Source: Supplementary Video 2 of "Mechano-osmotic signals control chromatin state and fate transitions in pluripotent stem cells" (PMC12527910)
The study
The authors use human induced pluripotent stem (hiPS) cells, human embryos and embryo models to study how growth factor signals, mechanical forces and osmotic state relate to the cell nucleus, chromatin and exit from pluripotency.

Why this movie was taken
To look at the nuclear envelope at high speed after a change of culture medium. The hiPS cells carry LaminB1-RFP, which marks the nuclear lamina at the nuclear edge (shown in greyscale). Four panels, left to right, as labelled: pluripotency maintenance medium; basal medium, which lacks the growth factors FGF2 and TGF-β1; basal medium plus FGF2; basal medium plus TGF-β1. Each panel shows different cells. Frames are 150 ms apart; the printed clock runs from 0 to 56.55 s. The caption gives a 40× air objective. Scale bar 7 µm. The time between the medium change and the first frame is not given for this movie.

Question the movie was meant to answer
How does the nuclear envelope behave over about a minute in each medium, and does this differ between media?

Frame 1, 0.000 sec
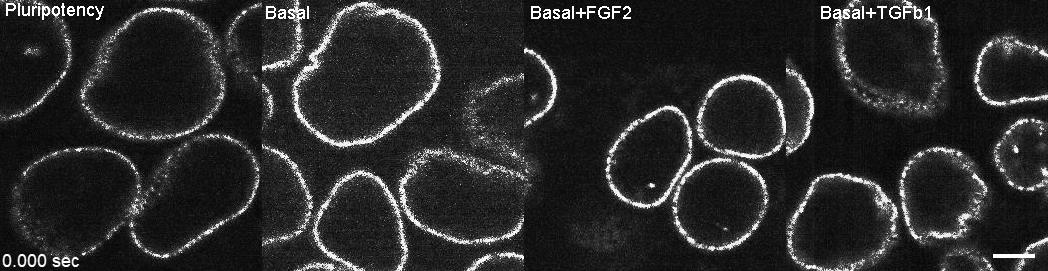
Each ring is the nuclear lamina of one living hiPS cell, where lamin B1, anchored by its lipid tail, forms a meshwork under the inner nuclear membrane. This shell shares the load between chromatin and osmotic pressure inside and the cytoskeleton and neighbouring cells outside. From other work, pluripotent cells have little lamin A/C, so their nuclei are soft and their envelopes can flicker under thermal and ATP-driven forces. A taut envelope should stay smooth and flicker little; one with spare surface, after volume loss or under compression, can wrinkle and move more. The movie tests whether withdrawing FGF2 and TGF-β1, or supplying only one, shifts that balance.

All the laminae are continuous, so these are intact interphase nuclei. In pluripotency medium they are mostly smooth ovals, and the FGF2 trio is rounder and smooth, flattened slightly where nuclei face each other. One large basal nucleus has a sharp inward notch, while its neighbours are smooth; with TGF-β1, two nuclei are crumpled along one side. Such folds suggest local slack or indentation, but could predate the medium change. Grainy, broad rims probably mark envelope cut obliquely, and the internal spots may be infoldings. A single frame cannot yet show fluctuation.

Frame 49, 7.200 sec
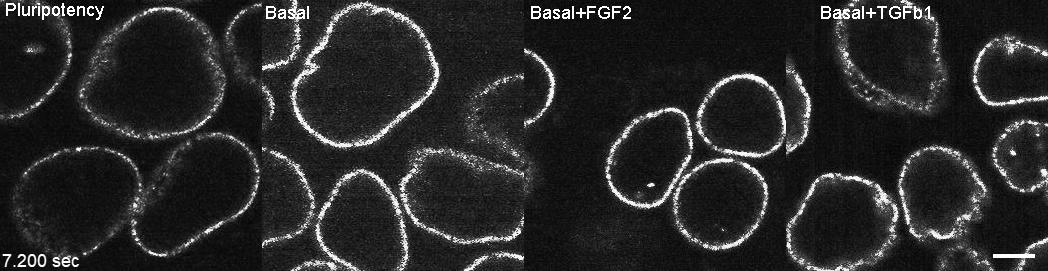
The nuclei hold their overall shape and size over these seven seconds, so the motion is local envelope bending rather than swelling, shrinkage or collapse. The clearest change is with FGF2. The elongated nucleus dents inward on its free shoulder by about 1 s, by roughly 2% of its width, and the dent is gone by 5.5 s. No neighbour presses there, so even an FGF2 envelope can be slack enough to buckle and recover under local forces. The other FGF2 outlines and the sharply focused parts of the pluripotency nuclei stay smooth.

The large basal nucleus keeps its notch at the same spot while its lips and tip shift slightly, and its lower flank varies between gently concave and nearly straight, by only about 1% of its width. The folded sides of the TGF-β1 nuclei persist, with small adjustments along the creases. Purely thermal ripples would be expected to turn over faster, so these folds are probably held by spare envelope area, chromatin attachments or cytoskeletal indentation; the movie cannot separate these. A difference between media is not yet clear.

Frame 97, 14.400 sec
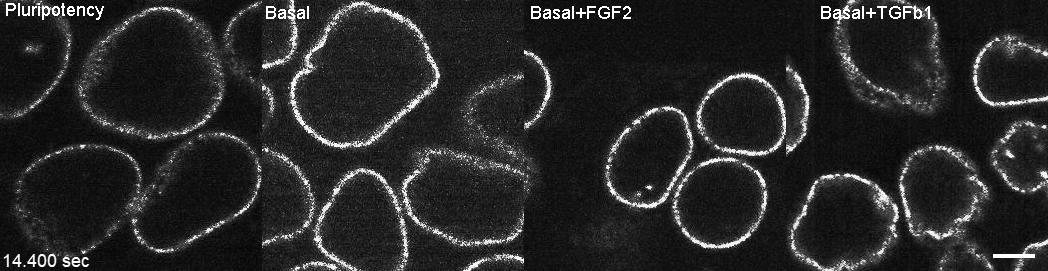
The elongated FGF2 nucleus shows the sharpest short-lived bending of this interval, which means part of its lamina can buckle and recover within seconds. A fold forms on its free upper side at about 12.5 s, reaches 3–4% of the nuclear width by 13.7 s and has nearly flattened by 14.4 s. It lies near the dent seen in the first seconds, so the same stretch of envelope may be compliant or repeatedly loaded. Thermal agitation, cytoskeletal pushes and chromatin pulls could each cause it.

The large basal nucleus bends less: its lower flank is slightly more concave, and a small inward kink near the lower pole at 12–13 s has flattened by 14.4 s. Its notch stays in place while the lips rearrange, so a held fold and mobile envelope coexist in one nucleus. With TGF-β1, a new small inward fold appears at the lower pole of the larger crumpled nucleus, and the small nucleus at the edge becomes more angular as its internal lamin spots change, probably infoldings shifting in or through focus. Pluripotency outlines stay comparatively smooth. So far the envelopes without FGF2 are not clearly livelier.

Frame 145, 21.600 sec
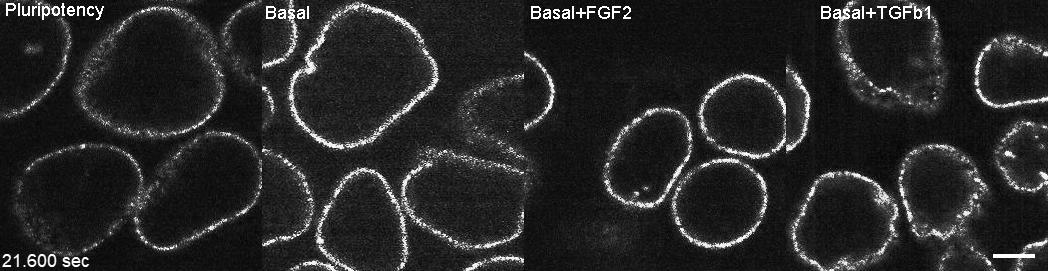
The FGF2 nuclei are smooth again over these seven seconds: the elongated nucleus has lost its fold without a trace, as expected of elastic bending, and what remains is broad. The upper nucleus of the trio is flat to slightly concave where it faces its round neighbour, and the elongated nucleus keeps its shallow dent toward the other two. Neighbours or intervening cytoplasm probably shape these faces. Any movement of these outlines is close to the lamin B1 grain.

In basal medium, the large nucleus keeps its notch, but the notch deepens by about half from 18 s and its inner tip becomes more hooked, while the lower flank stays only slightly concave. This looks like a stable fold being drawn further in, and the earlier kink does not clearly return. The TGF-β1 nuclei keep their scalloped sides, and the smaller crumpled one also gains a lasting fold on its upper shoulder, so its crumpling is spreading. Persistence beyond 20 s strengthens the case that the folds are held rather than purely thermal ripples, though what holds them is not visible. Pluripotency outlines barely change.

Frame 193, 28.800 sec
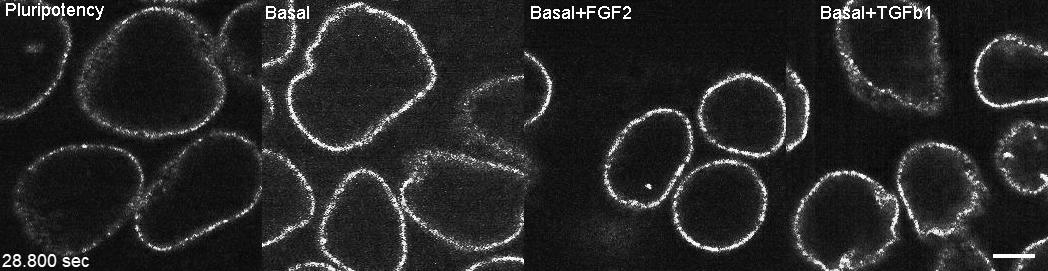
The basal envelopes fold further in two nuclei, so the bending is not confined to the large one. An adjacent nucleus, smooth beside its end until about 25 s, develops an inward step there that sharpens through 28.8 s. Part of this rim is cut obliquely, so some of the change could be depth, but the in-focus edge turns inward too. No nucleus presses into it, which leaves local cytoskeletal force, chromatin pull or buckling of slack lamina.

In the large basal nucleus, the lower flank turns wavy at about 22.5 s, eases a little and then deepens again, remaining concave at 28.8 s. A separate dent above the shoulder peaks near 23.6 s and is gone by 28 s, and the notch deepens to nearly 8% of the nuclear width by about 26 s before it begins to open. These sites change on different schedules, as local forces on a compliant shell would produce.

With FGF2, outlines stay smooth while the paired lamin spots in the elongated nucleus give way to one brighter spot by about 25 s, probably an infolding moving through focus. The TGF-β1 folds persist, the lower-pole fold growing larger. Pluripotency outlines change little.

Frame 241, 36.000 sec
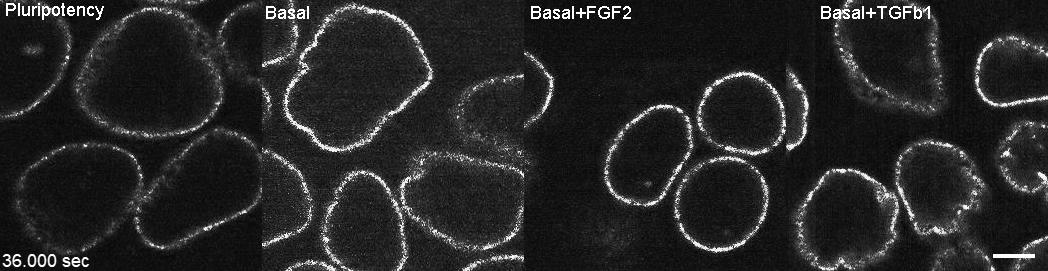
The large basal nucleus bends in more than one place, so its compliance is not confined to the previously active flank. That flank eases briefly near 29.5 s, then sinks by about 31 s to over 3% of the nuclear width and stays step-like to the end, so this undulation is deeper and longer than the earlier ones. At about 35.2 s a new inward kink forms on the opposite side near the lower pole and reaches 2% of the width within a second, while the notch, shallow around 31 s, sharpens again. Adjacent nuclei do not press into the kink, which argues against direct nuclear contact. Local cytoskeletal force, chromatin tethering or buckling of slack lamina remain possible. The adjacent basal nucleus keeps its new step, so that fold is now held for several seconds.

With FGF2, outlines stay smooth, though the elongated nucleus keeps its broad dent. Its internal lamin spot fades, probably as an infolding leaves focus. The TGF-β1 folds persist, including the lower-pole fold, with small changes in scalloping, and pluripotency outlines barely change.

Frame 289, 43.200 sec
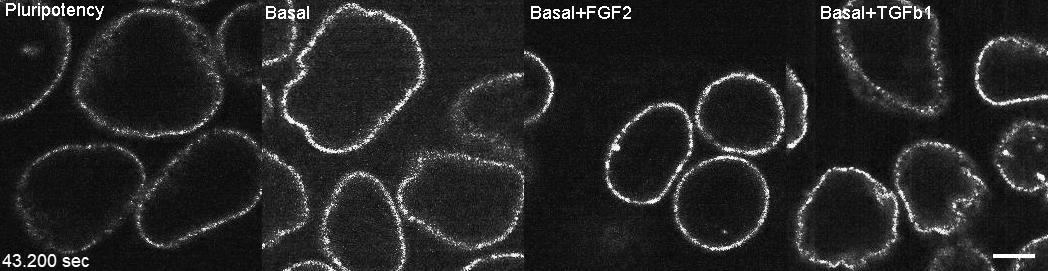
The new basal kink persists and pulses rather than disappearing. It holds at about 1–2% of the nuclear width, softens near 39.5 s, recovers by 40.6 s, becomes shallowest at 42 s and then deepens to about 3% by 43.2 s. Repeated bending at one site suggests a locally compliant or slack patch of lamina, or a recurring pull or push there; the movie cannot say which. The opposite flank behaves differently. A second dent appears near its shoulder by about 38 s, peaks near 39.8 s and mostly relaxes by 43.2 s, while the flank's own concavity becomes shallower. The two sides change on their own timing, which points to local forces, although a slow loss of volume alongside them cannot be excluded. The notch persists throughout, as does the step in the adjacent nucleus.

With TGF-β1, the scalloped side of the smaller crumpled nucleus becomes much more deeply creased after 39 s, roughly doubling its indentation, so its held folds also remodel over seconds. With FGF2, outlines stay smooth although the elongated nucleus gains a bright lamin spot at its rim by about 39.6 s, probably a small fold entering focus. Pluripotency outlines again change little.

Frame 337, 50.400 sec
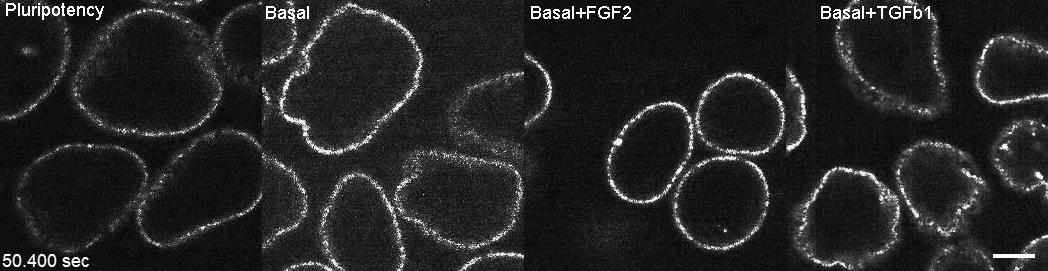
The large basal nucleus buckles again at its recurrent site, and this time the kink lasts. It nearly flattens at 44.7 s, returns by 46.8 s, deepens to just over 5% of the nuclear width by 48.8 s and is still as deep at 50.4 s, its strongest bend so far. The return to the same spot suggests a lasting weak or slack patch, or a local attachment that keeps being loaded. The longer dwell fits a sustained pull or push, or a fold settling into a semi-stable state, better than a purely thermal ripple, but no force is visible here. The opposite flank is concave by 44.4 s and stays wavy before softening at the end, while the notch persists. The adjacent basal nucleus keeps its step, which deepens again by about 50 s, and its lower flank becomes wavy, although its upper rim is partly out of focus.

With TGF-β1, the deeply creased side becomes shallower and blurrier, through unfolding or movement in depth, while the larger crumpled nucleus starts to wrinkle on a previously smoother side. FGF2 nuclei stay smooth, with the rim lamin spot retained, and pluripotency outlines change little.

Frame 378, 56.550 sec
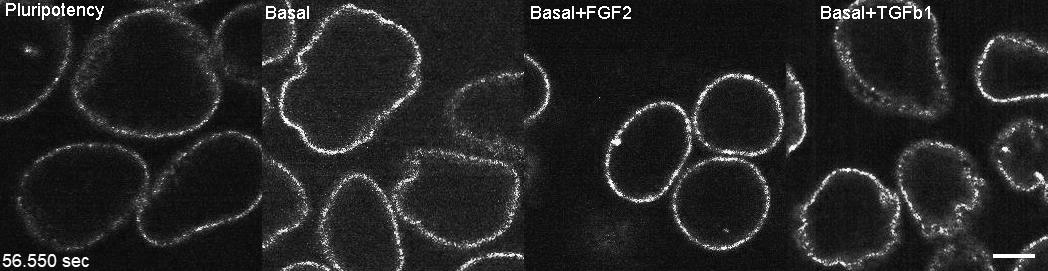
The large basal nucleus keeps bending to the end. Its recurrent kink falls to about half its depth within two seconds and settles at 2–3% of the nuclear width, so the deep fold was only partly released. On the opposite flank, the step-like dent deepens by 52.5 s and stays, reaching about 4% near 55 s, and a second dent sits at the shoulder from about 52 s. Since the start, this nucleus's optical section has lost about 5% of its area while its outline has kept its length, as expected if a shell of fixed area becomes slacker, but a drift in focus could contribute. The flanks still change out of step, which favours local forces acting on slack lamina. The notch and the adjacent nucleus's step persist.

With TGF-β1, the creases sharpen and shift but remain, and new wrinkles persist in the larger crumpled nucleus. The FGF2 and pluripotency laminae stay smooth where they can be read.

Over the minute, the deepest and longest-lasting folds occur without FGF2. That fits FGF2 helping keep the envelope taut, assuming the maintenance medium supplies it. However, an FGF2 nucleus also buckled and recovered early on, a basal neighbour stayed smooth, nuclei are few, and tension was not measured.

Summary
Lamin B1 forms a thin elastic shell under the nuclear membrane, loaded by chromatin and osmotic pressure inside and by cytoskeleton and neighbouring cells outside. A taut shell should stay smooth; one with spare area can fold and bend. From other work, spare lamina area is stored in folds and wrinkles that vanish when the shell is tensed (PMC10308086). All the laminae stay continuous over 56.55 s, and most of the change is local bending.

The large basal nucleus is the most mobile. Its notch is present throughout, its flank dent deepens from about 22 s, and an opposite kink forms at about 35 s, waxes and wanes, and peaks near 50 s at about 5% of the nuclear width. Its section loses about 5% of its area at constant outline length, so slackening is possible, but so is focal drift. An adjacent basal nucleus forms an inward step from about 25 s that lasts to the end. Two TGF-β1 nuclei keep crumpled sides, remodel their creases and gain new folds. The elongated FGF2 nucleus buckles and recovers twice in the first 15 s, then stays smooth. Pluripotency nuclei are smooth where sharply focused.

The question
The movie answers this partly. The largest and longest-lasting folds are in basal medium (28.8, 36, 50.4 and 56.55 s) and with TGF-β1 (14.4 to 56.55 s), where creases both persist and move over seconds. FGF2 envelopes are smoother, but not still: one dents at 1–5 s and folds at 12.5–14.4 s. Away from the folds, the small seconds-scale bending, a few tenths of a percent of nuclear width, overlaps between media and lies close to the noise. The difference is therefore in deep, lasting folds more than in general flicker. It is consistent with FGF2, but not TGF-β1 alone, keeping the envelope smooth. Few nuclei, different cells per panel, oblique rims (notably in pluripotency) and no view before the medium change limit this; contour tracking across many nuclei would be needed.

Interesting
First, the basal kink keeps returning to one site, suggesting a weak lamina patch or a repeatedly loaded attachment. I am fairly sure of the recurrence, unsure of the cause. In the authors' companion drug movie, one cytochalasin D nucleus and one ATP-depleted nucleus stay rounder and quieter than a basal one, which hints at active, actin-dependent forces; but a nucleus given cytochalasin D plus nocodazole still deforms, and these are single cells. In HeLa-type studies chromatin also contributes to inward fluctuations in late G2 and prophase (PMC10338514). Imaging lamin with actin, microtubules and chromatin during acute inhibition would test it.

Second, the TGF-β1 folds begin clustered on parts of the envelope, then new ones appear elsewhere. Uniform volume loss alone would not obviously localise them; a centrosome or nearby cytoskeleton could indent one side. An actin cap is an unlikely cause, because hiPS cells lack one (PMC3344930). The cause is speculative; three-dimensional imaging with centrosome and actin markers would help.

Third, the FGF2 nuclei contain changing lamin spots, and the elongated one gains a rim spot by about 40 s. Infoldings may store spare envelope beneath a smooth outline, though focal drift or lamin aggregates are possible. My confidence is low; fast volumetric imaging with a membrane marker, during hypo-osmotic swelling, would show whether they unfold.

